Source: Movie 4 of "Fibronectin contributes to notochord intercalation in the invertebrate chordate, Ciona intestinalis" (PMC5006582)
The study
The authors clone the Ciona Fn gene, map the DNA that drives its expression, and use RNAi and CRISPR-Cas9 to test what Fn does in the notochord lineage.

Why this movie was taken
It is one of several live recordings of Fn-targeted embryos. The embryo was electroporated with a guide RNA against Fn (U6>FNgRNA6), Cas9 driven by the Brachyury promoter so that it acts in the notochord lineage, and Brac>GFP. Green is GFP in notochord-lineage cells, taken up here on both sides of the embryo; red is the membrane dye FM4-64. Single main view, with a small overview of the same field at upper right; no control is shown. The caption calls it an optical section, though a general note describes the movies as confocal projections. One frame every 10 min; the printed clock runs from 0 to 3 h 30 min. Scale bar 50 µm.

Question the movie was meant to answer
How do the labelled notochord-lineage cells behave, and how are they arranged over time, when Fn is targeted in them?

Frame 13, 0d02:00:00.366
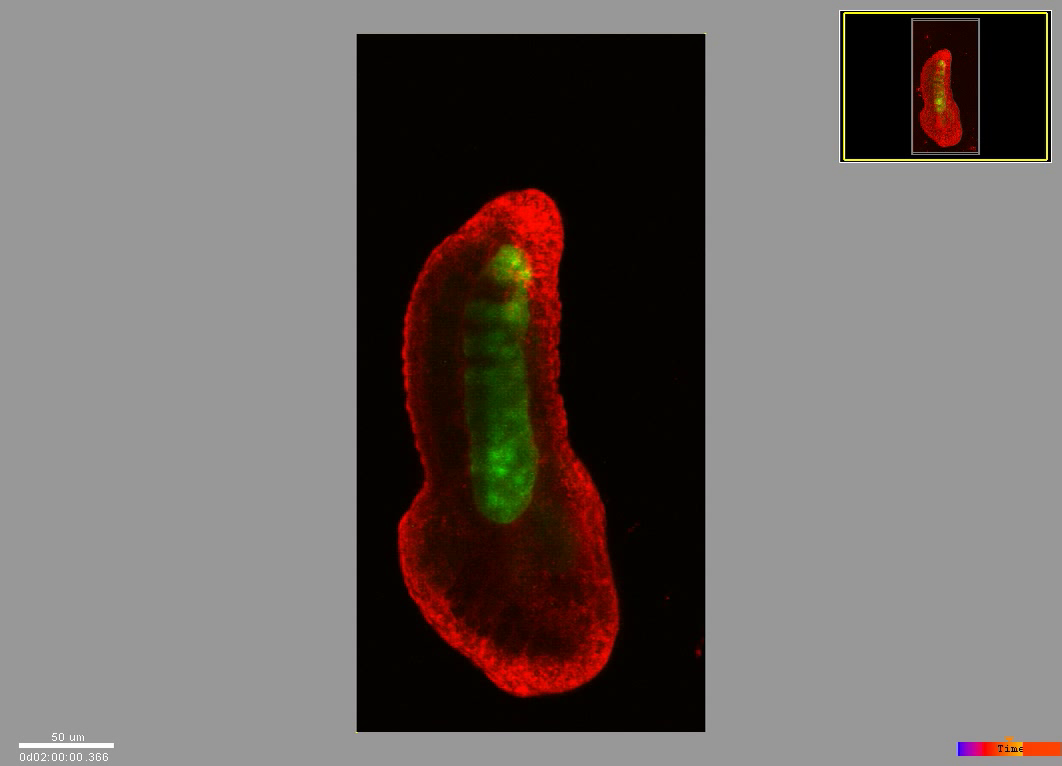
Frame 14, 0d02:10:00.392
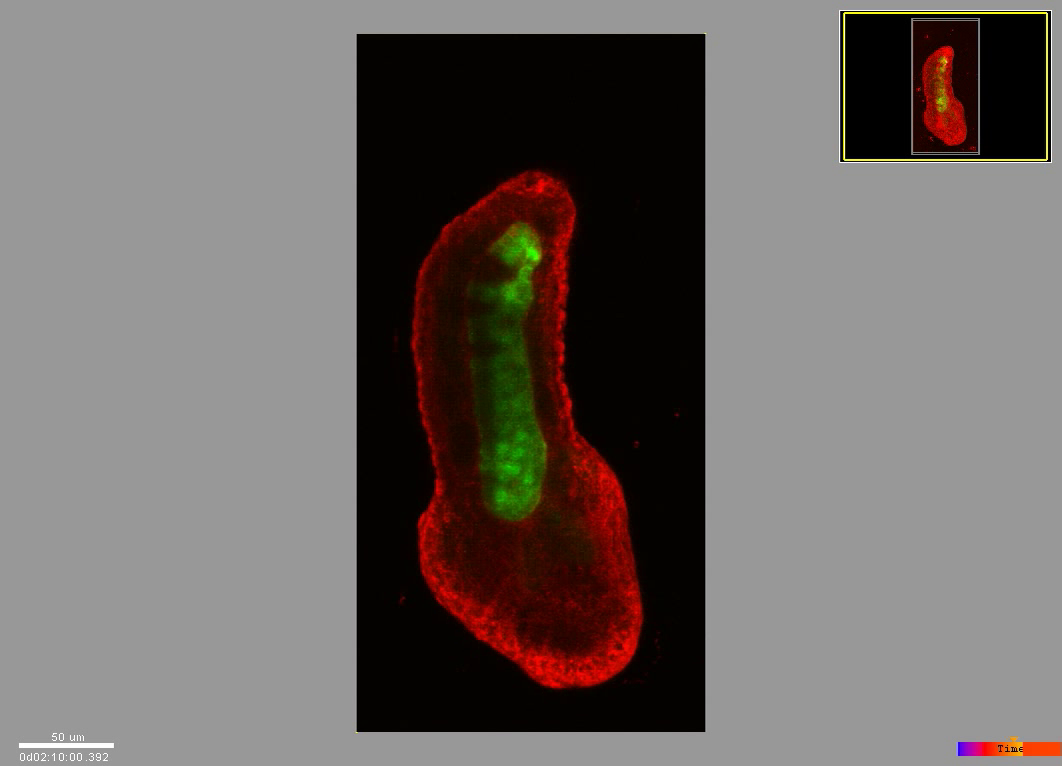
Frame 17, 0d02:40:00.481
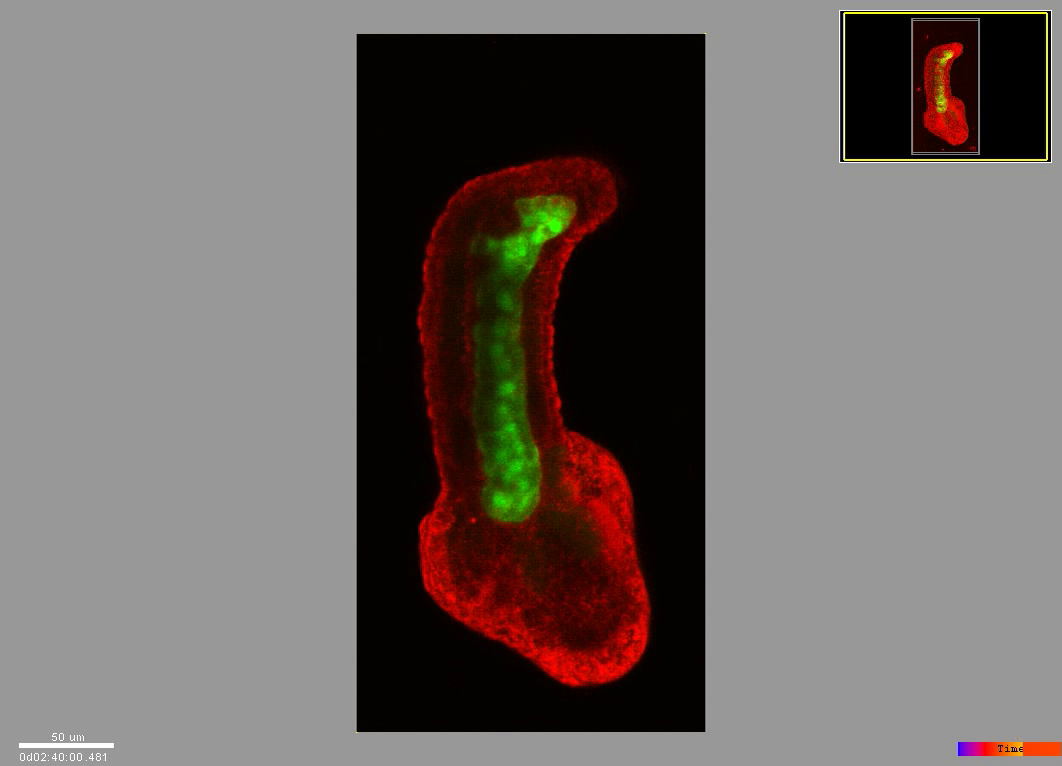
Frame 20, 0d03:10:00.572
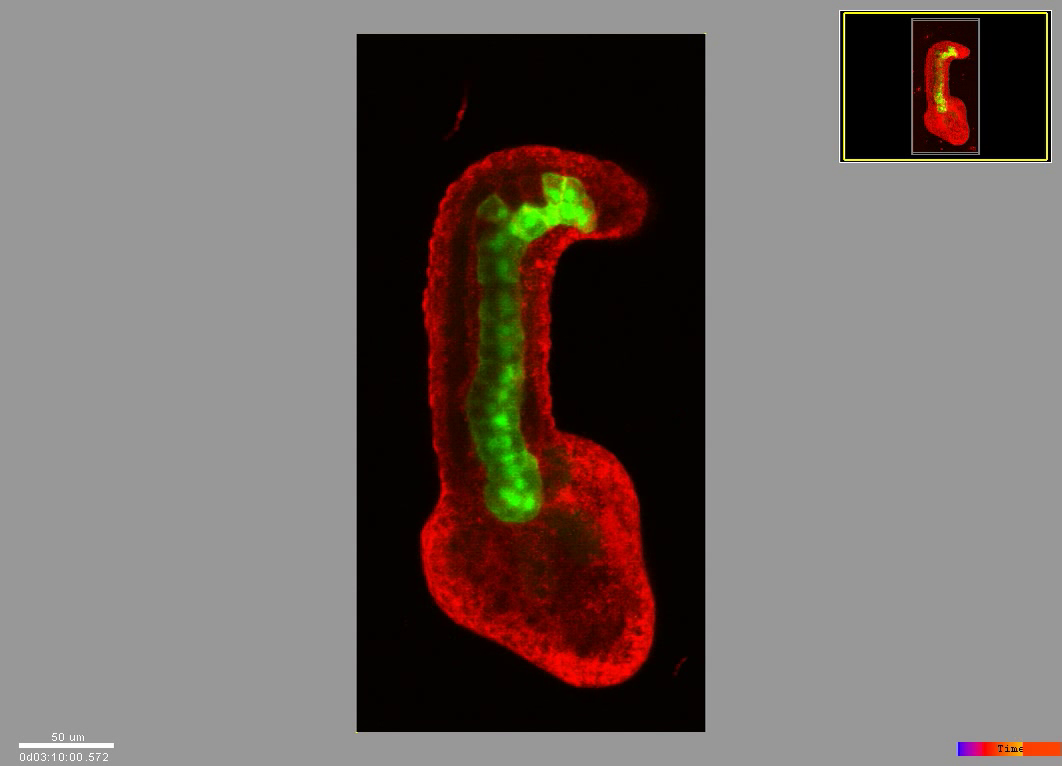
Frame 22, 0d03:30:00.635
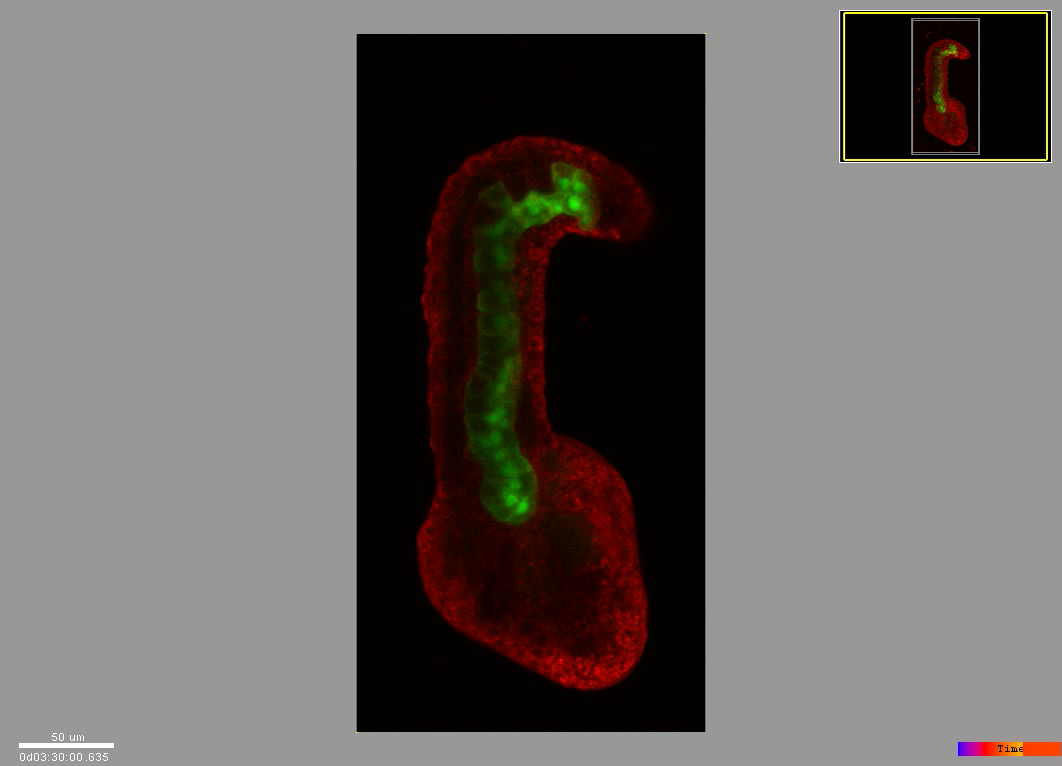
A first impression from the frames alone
Convergence and extension proceed, but both ends of the notochord stay disordered. Seen: the array becomes long and narrow and its middle shows a row of GFP-bright spots, yet the front keeps zigzag or side-by-side spots and the tip group stays a cluster to the end. Inference: gross narrowing may be separable from the last steps of intercalation (final wedging into single file and alignment), and Fn may matter mainly for those last steps or at places with little Fn from neighbouring tissue. Mosaic Fn loss, normal regional timing, unlabelled cells and a changed focal plane are alternatives, and no control is shown.

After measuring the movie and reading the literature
Front of sea-squirt notochord lines up last
In one filmed sea-squirt embryo with the matrix protein fibronectin targeted in its future notochord, nuclei of the shaft fell into line before those at the front, which were still lining up when the film ended, while a clump near the tail tip stayed; with no control filmed, the cause is unknown.

Two tests this claim needs could not be run: no control embryo was filmed and no z-stack is available. What follows is one embryo in one plane.

The Ciona notochord begins as a sheet of 40 cells that interleave until they stand in single file. The first reader proposed that, with fibronectin targeted, gross narrowing succeeds but both ends stay disordered.

The pixels support this in part. The array lengthens, narrows, and its nuclei (bright spots, probably) line up in the shaft first. In frames 17-20 sideways scatter is 5.7-5.8 µm within 25 µm of the front against 3.6-4.3 µm in the shaft, at three of three detection thresholds (n = 22-23 and 18-21 spots, p 0.017-0.030). In frames 12-16 there is no difference. The front then tightens too, to 3.4 µm in frame 22, but this fall passes at only two of three thresholds and leans on the last two, dimmer frames. Spots recur between frames, so the p values flatter. The front is late, not shown to be permanently disordered.

At the tip, at least three cell outlines lie side by side in frames 18-22. Size is no support: the group's inscribed diameter slips from 20.7 to 17.6 µm, no wider than the shaft and close to single terminal cells in Movie 6.

The middle is less tidy than it looks. Nuclei sit medially while cells still interleave, so one row of nuclei can belong to two rows of cells. Part of the shaft shows dark compartments beside the bright row, resembling the stable bilayer the authors report for this movie.

A crowded front with posterior labelled cells apparently in file appears in two of two other tail-stage embryos; the tip clump in none of two. Both are Fn-targeted, and incomplete labelling could hide disorder.

The paper already reports localized failure, worst in anterior-medial regions, with posterior cells often intercalating fully (Figs. 4 and 5). Crowded posterior ends also appear in its RNAi embryos by my reading. What remains beyond it is a modest ordering measurement and one tip clump.

The best account is patchy delay or failure in a mosaic embryo, plus a late front that may be normal. Whether fibronectin acts mainly on final wedging, or where neighbours supply little of it, is untested. The embryonic reporter is in the notochord itself; the two brighter front cells are a late-larval finding. Stacks of mismatch and Fn-guide embryos of equal age would decide it.

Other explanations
(1) Normal timing at the front, no Fn effect there (about 35%, front only). For: front order is still changing at the last frame; 2 of 2 other embryos also show a later front. Against: the paper scores more moderate defects with the Fn guide than with mismatch controls in fixed late embryos, worst anterior-medially. Needs a control movie; cannot be run.
(2) Tip clump from this embryo's bend, mounting or general toxicity (about 30%, tip only). For: it sits just beyond a sharp bend, and 0 of 2 other embryos show it; mismatch controls include mild and moderate defects (Fig. 4d). Against: the clump is present in frame 14, before the sharp bend.
(3) Focus or projection overlaying cells that are in file (about 20%). For: one plane; caption and general note disagree on section or projection; frames 21-22 dim; tip size matches single terminal cells elsewhere. Against: outlines side by side in the plane. Needs the z-stack; cannot be run.
(4) Fn needed only for final steps or where neighbours supply little Fn (first reader; about 10%). For: gross narrowing proceeds. Against: embryonic Fn reporter expression is in the notochord itself (Fig. 3); published defects are anterior-medial, not both ends; mosaicism explains partial narrowing equally well. Not tested here. Reporter enrichment in two front cells (Additional file 5) is in late larvae, so does not bear on this stage.

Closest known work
Nearest: PMC5006582 (opened), the source. Same embryo, bilayer, local failure with overall elongation. Left as new: only the shaft-before-front measurement and one tip clump, an exception to its "often".
PMC2966392 (opened, passages): Eph4 or Dishevelled interference leaves Ciona intercalation incomplete with fate intact; other genes, and no live ends-versus-middle comparison in the passages read.
PMC4892338 (opened, passages): nuclei sit medially during Ciona intercalation, so one midline row is not proof of single file.
PMC7661463 (opened, passages): two-row stage and ventral bending of the normal ascidian notochord; no Ciona Fn loss in passages read.
PMC4417934 (abstract only): prickle mutant in Ciona.

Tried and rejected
Fixed-threshold segmentation and spot counts lost the tail in frames 21-22 and counted texture; discarded. Shaft part of a check merged trunk signal and edge peaks; discarded. Movie 3 cell sizes in a check used a wrongly detected scale bar (250 px, clipped at the crop edge); discarded. Tip width as evidence of a clump: rejected, since it matches single terminal cells in Movie 6. Saturation as cause of the clump: rejected. Counting 40 cells or cells per cross-section: impossible in one plane. Seven-plus literature searches found no paper on regional order of intercalation under Fn loss; the index may lack it.

